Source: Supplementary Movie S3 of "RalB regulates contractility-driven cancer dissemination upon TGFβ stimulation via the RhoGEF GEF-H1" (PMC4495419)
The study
The authors use A549 human lung adenocarcinoma cells, which undergo epithelial-mesenchymal transition (EMT) when treated with TGFβ, to study how cancer cells move through and interact with extracellular matrix, and what Ral and Rho family signalling does in it.

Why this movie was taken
It compares cells with and without TGFβ1 on a soft matrix. Left panel: untreated A549 cells. Right panel: TGFβ1-treated A549 cells (the paper routinely treats with 2 ng/ml for at least 7 days; not restated for this movie). Both were seeded on thick layers of collagen gel. The images are greyscale transmitted light, apparently phase contrast (the mode is not stated for this movie), with no fluorescent marker; the collagen is not labelled. Images were taken every 60 min for 4 days (100 frames). No clock is printed. Scale bar 50 µm, at the bottom right of the left panel.

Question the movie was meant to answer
How do cells in each condition behave on the collagen layer over time, and does anything happen to the gel around or beneath them?

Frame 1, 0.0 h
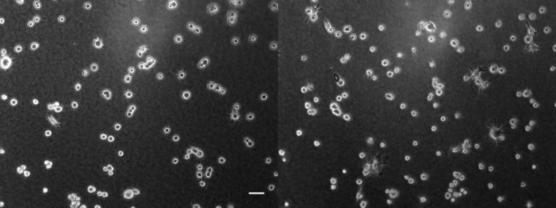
These A549 lung carcinoma cells have only recently settled on a thick, compliant layer of fibrillar collagen I (the likely type), which they must grip through integrins and pull on with actomyosin. A rigid dish resists that pull and lets cells flatten, whereas a soft gel yields, so spreading depends on how much force the cells make and how far the fibrils stiffen or align under it. Untreated A549 cells are epithelial and tend to hold together through E-cadherin. TGFβ is known to weaken those junctions and raise integrin expression, Rho-driven contractility and often matrix proteases. The comparison therefore asks whether cells after EMT move differently and whether they pull in, remodel or degrade the gel.

Most cells in both conditions are still round and refractile, singly or in small clumps, so adhesion is at an early stage. Among the TGFβ-treated cells, several individuals or clusters already carry ragged, radiating processes, and a few are elongated; untreated cells show little of this beyond an occasional streaky, elongated patch. The treated cells are probably engaging the collagen sooner, though some of the radiating texture could be fibrils bunched by traction rather than protrusions. The gel otherwise looks uniform, with no hole or large-scale deformation yet.

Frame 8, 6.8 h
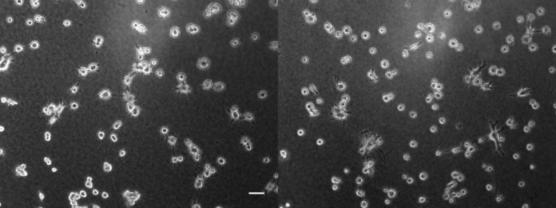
Untreated cells are now gripping the collagen too, so engagement with the gel no longer sharply separates the two conditions. Over these hours, several round untreated cells put out short, ragged processes, and neighbours draw together into chains and compact groups. Cells could be crawling toward each other, or being pulled along fibrils under shared traction, with cadherin contacts probably holding them once they touch. Some new doublets may instead come from division.

TGFβ-treated cells are uneven: many remain round and almost stationary, while a minority probe strongly. One cell or small group extends long, branching processes by about 5 h and keeps them, consistent with sustained adhesion and actomyosin pulling. A ragged group near the upper left rounds up at about the same time, so early attachments are reversible.

The first sign that treated cells may be distorting the gel appears beside a ragged group in the lower left. Dark, spiky patches spread around it between 2 and 6 h, probably collagen puckered by its pull, though a cell slipping out of focus would look similar. By 6.8 h the group has split and its upper part has moved off; no tear or broad collapse follows.

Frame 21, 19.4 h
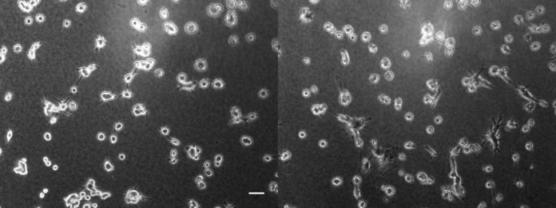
The TGFβ-treated cells that grip the collagen are now moving and linking up, while untreated cells mostly stay compact. From about 13 h, treated cells elongate and line up end to end into cords between clusters. This would fit traction that aligns and stiffens fibrils, which then guide neighbouring cells, though aligned fibrils are not resolved here. Attachment remains reversible: a cell group near the top holds a long process from about 8 to 17 h, then has largely withdrawn it by 19 h.

In the most active treated group, the dark area broadens by 8 to 9 h and gains a hazy border. It then travels roughly 100 to 150 µm with the moving cells by about 14 h, leaving ordinary-looking gel behind. Contractile cells are probably dimpling or bunching the gel, or sinking into it out of focus; a deformation that follows the cells and then relaxes is not a lasting hole. Many round cells nearby barely move, so any strain stays local.

Untreated cells keep short spikes, and some loose chains gather into tighter clumps, consistent with retained cell-cell adhesion and weaker traction.

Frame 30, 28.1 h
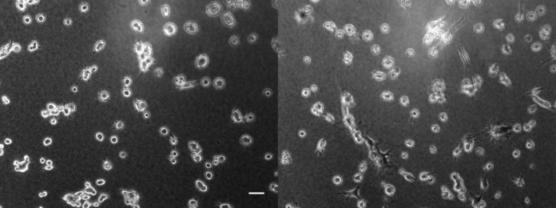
The TGFβ-treated cells are now joining into longer multicellular cords, but these remain dynamic. A round cell and the elongated group beside it connect by about 24 h. A thin process already spans the gap between that group and the dark, ragged group at 24 to 25 h, as the dark group re-emerges from a blurred phase. The dark group then closes the distance, and by 28 h all three form one cord nearly 300 µm long. Cells could be hauling themselves in along that first attachment; mutual traction that tightens the collagen between them would help, but direct reach may suffice. Another cord breaks by 21 h and its lower part shortens into a compact group, so such links fail as well as form.

Fine parallel streaks develop around a bright treated cluster by 28 h and also appear apart from rounded cells. They are probably slender cells above or below the focal plane, although bundled fibrils cannot be excluded. Dark patches still travel with active cells, favouring local gel deformation over a permanent hole.

Untreated cells barely migrate; one loose chain compacts and another cluster loses most of its spikes, suggesting cohesion outweighs outward grip.

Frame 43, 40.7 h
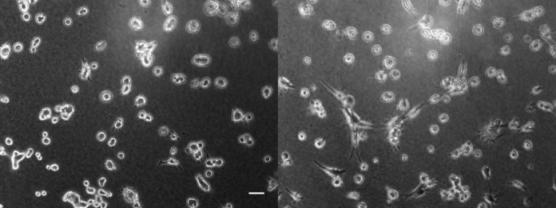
The TGFβ-treated cells are now building a branched network, probably under tension carried through the collagen. The cord seen at 28 h parts within two hours. Its dark, ragged end becomes a radiating group by 35 h, with neighbours turned toward it like spokes, then compacts and travels roughly 80 to 100 µm, joining the remaining cord and a spindle cell by about 39 h.

That spindle cell is informative: round at 28 h, it elongates by 30 h along the line between this group and another cluster, hours before touching the group, and barely moves while the group comes to it. This favours guidance by tensed, aligned fibrils over chance contact, though a chemical cue is possible. The parallel streaks at the new junctions could be thin processes or bundled collagen.

Two other treated groups bridge by 32 h, then contract into one. Gel left by the dark group looks uniform again, arguing against a lasting hole. Untreated cells mostly stay put; one chain splits into compact clumps.

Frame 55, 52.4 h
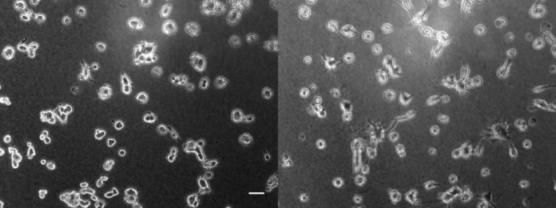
The TGFβ-treated network is now failing under its own pull. The left cord draws in its side branches and straightens. By 50.4 h it is a narrow, nearly straight strand about 230 µm long, and one hour later it has parted: a compact pair remains at the upper end, while the rest ends well below. The gap then widens over the next hour as the lower piece shortens toward its far end, as a strand released under tension would. Contractile tension probably outgrew a cell-cell or cell-collagen attachment, although active release would look similar. The arm toward the upper-right cluster also separates by about 46 h.

Single treated cells are quick. One spindle cell covers roughly 95 µm in two hours and apparently joins the central group by 46.5 h. Another stops beside round cells by 48.5 h. Guidance along tensed fibrils could steer them, but only the first clearly reaches a group.

Neighbours elongate toward the ragged dark group by 52 h, suggesting renewed local traction. No lasting hole is evident. Untreated cells mainly rearrange within clusters or join nearby clumps, and several islands look larger, probably in part through division.

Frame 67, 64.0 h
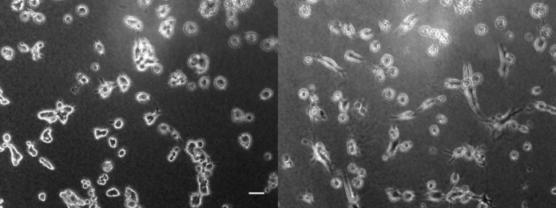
The TGFβ-treated cells are cycling through gathering, pulling and dispersing, so single links fail while the network as a whole persists. The left group compacts and by 58 h radiates processes like a star, suggesting a burst of traction. Within two hours it scatters. One cell reaches a nearby pair with a long process, and its body follows by 62 h, consistent with anchoring ahead and contracting behind. A ragged part moves the other way and merges with a cell that had stayed round, and slender cells stretch downward.

Meanwhile the dark, ragged group and the cross-shaped cluster extend toward each other from about 58 h. A thin thread joins them by 60 h, is lost or very faint an hour later, and is back by 62 h, when it thickens into a curved cord that appears to continue toward the far-right cells by 64 h. The repeated reaching suggests that first contacts are weak and must be reinforced; tensed collagen could guide it, though chemical cues remain possible. Gel vacated by the star shows no lasting hole.

Untreated cells still hold together: one chain consolidates and a large cluster lengthens, but none scatter like this.

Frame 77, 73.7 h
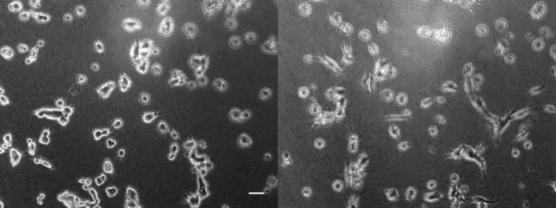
The TGFβ-treated cells are repeatedly pulling themselves into temporary networks, with the fast step being cord assembly. A cross-hatched cell, probably out of the focal plane, drifts up, stretches into a streaked spindle by 67.9 h and apparently joins an upper group by 68.8 h. A ragged group to the lower left turns toward a nearby trio by 70.8 h. One hour later, the upper group, trio and lower cells lie along one diagonal nearly 400 µm long. By 73.7 h it has split: the lower part has contracted into a compact arc, while streaked cells remain with the upper group. Near-simultaneous alignment fits tension carried along collagen, though crawling or chemical cues could contribute.

The curved cord on the far side persists and by 72 h runs without a visible gap into the far-right cells, so some links last many hours. A thin branch to the dark group below is present by 66 to 68 h but has parted by about 72 h. Vacated gel still shows no lasting hole. Untreated clusters mostly stay in place, reshaping and compacting.

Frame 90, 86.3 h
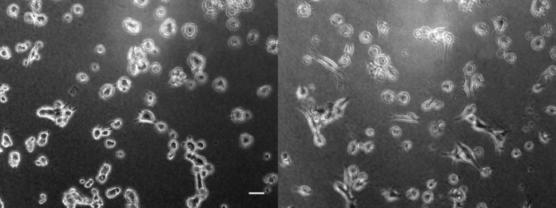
The TGFβ-treated cells keep recycling their links, recruiting at least one cell that had stayed round. The left arc compacts by 75.6 h and takes in a neighbouring round cell by about 79.5 h, then spreads again. By 84.4 h a process meets a round cell below, and by 86.3 h a thick cord joins them. That cell scarcely moved beforehand, so the group, or strain it put into the collagen, probably triggered its engagement. The dark, ragged group looks similar but differs: no round cell lay at the end of its long arm, whose tip instead swells into a round body by 82.4 h, so one of its own cells is probably rounding up while still tethered.

The curved cord loosens by 77.6 h and is in two pieces by about 80 h. A thin line stays stretched close to its former course until about 83 h, and by 84.4 h a new process reconnects the pieces close to that line; by 86.3 h the link has shortened, leaving the former upper cells behind. The line could be a strained collagen strand or a retraction fibre; either would give a track for rejoining.

Dark patches shift within the left group, still favouring local gel deformation; no lasting hole is evident. Untreated clusters only reshape slightly.

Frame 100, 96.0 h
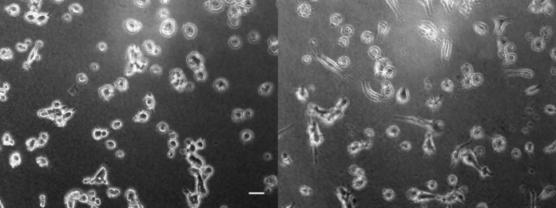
The TGFβ-treated cells end the movie still making and breaking links. A spindle cell reaches a textured round cell by 88.2 h as the curved cord extends toward them. An hour later they form a chain roughly 400 µm long. By 91.2 h it has parted: one former cord cell stays with the spindle and pulls downward, while the remaining spread cells give way to round ones by 96 h, probably by losing grip. Convergence from both sides fits tension carried through collagen, with release after traction outgrows attachment.

A cross-hatched cell leaves the upper group by about 90 h, nearly rounds up, then curves beside a round cell by 96 h. Its streaks turn and reform with it, and round cells beside it carry concentric rings, so the streaks are more likely the outline of a slender cell out of the focal plane than permanently bundled collagen. The left cord also splits by 96 h, while a new cord forms near the lower edge of the field.

Vacated gel shows no lasting hole. Untreated clusters barely migrate, although one small group merges and compacts, consistent with retained cohesion and weaker outward traction.

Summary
A549 cells grip soft collagen through adhesions and pull on it with actomyosin, so cell-cell cohesion competes with traction on the matrix. At 0 h most cells in both conditions are round, though some TGFβ-treated groups already have ragged processes. By 7 h untreated cells also put out short spikes, but they then mostly merge with neighbours and compact (19–96 h), barely migrating, as expected if cadherin contacts dominate. Untreated islands also enlarge: the area they cover rises by about 75%, against about 45% for treated cells, probably through division, although blur inflates both figures. In other work EMT strongly slowed carcinoma cell growth in collagen gel (PMC3534040).

From about 13 h, a subset of treated cells elongates, migrates and links end to end. Cords form, contract, part and re-form: one nearly 300 µm long at 28 h, a strand parting between 50 and 51 h, a star dispersing at 58–60 h, a diagonal of nearly 400 µm at about 72 h, and a chain of similar length at 89 h gone by 91 h. Tension carried through collagen may guide these encounters, but fibrils were never resolved. Many treated cells stay round for long periods, yet at least one is drawn in late (84–86 h), so roundness need not mean inability to respond.

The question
The movie answers clearly for behaviour and partly for the gel. Untreated cells stay compact and nearly stationary, whereas many treated cells elongate, migrate and form transient cords (compare 19.4, 52.4, 73.7 and 96.0 h). Dark, spiky or blurred patches around active treated groups (from 2–6 h, broader at 8–14 h, and later) suggest local dimpling or bunching, largely reversible because vacated gel looks uniform again. I saw no lasting hole, tear or wholesale collapse. Round neighbours used as markers drift by only about 2 µm per hour in both conditions and show no consistent shift toward contracting groups, so any far-reaching strain is at most a few micrometres. A companion movie of treated cells at higher magnification does show faint creases left in the matrix for many hours, so finer lasting marks could be missed here. Unlabelled collagen and a single focal plane cannot establish fibril alignment, degradation or invasion. Each condition has one field, and early differences at 0 h could partly reflect seeding or prior state.

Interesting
First, treated cells sometimes elongate toward others before contact (28–39 h, 88–89 h). This could be mechanical communication through strained collagen, as shown for fibroblasts and stem cells on fibrin (PMC2711623); low to moderate confidence, because round neighbours did not visibly shift and thin processes sometimes bridged the gap first (24–25 h, 60 h). A thin line near a parted cord at 78–83 h, close to the path along which it rejoined, could be a strained fibril or a retraction fibre. Image fibrils by reflectance with embedded beads and labelled membranes, then cut the gel between cells or inhibit ROCK; compare with a chemoattractant-receptor blockade.

Second, treated cells increasingly show concentric rings, and spindle cells show parallel streaks (28–96 h). These are probably defocus fringes: round cells in both conditions give wider rings with time, and treated ones clearly dimmer ones. Cells at different depths through invasion, gel sinking or piling up, cell growth and focus drift could all contribute. Fairly sure of defocus, unsure of cause. Confocal z-stacks with labelled membranes and surface beads would separate these.

Third, only some treated cells are active at once, while others stay round for days and then engage. EMT may be uneven, or local stiffness may gate spreading; low confidence. Track single cells with a vimentin or E-cadherin reporter while stiffening collagen locally.

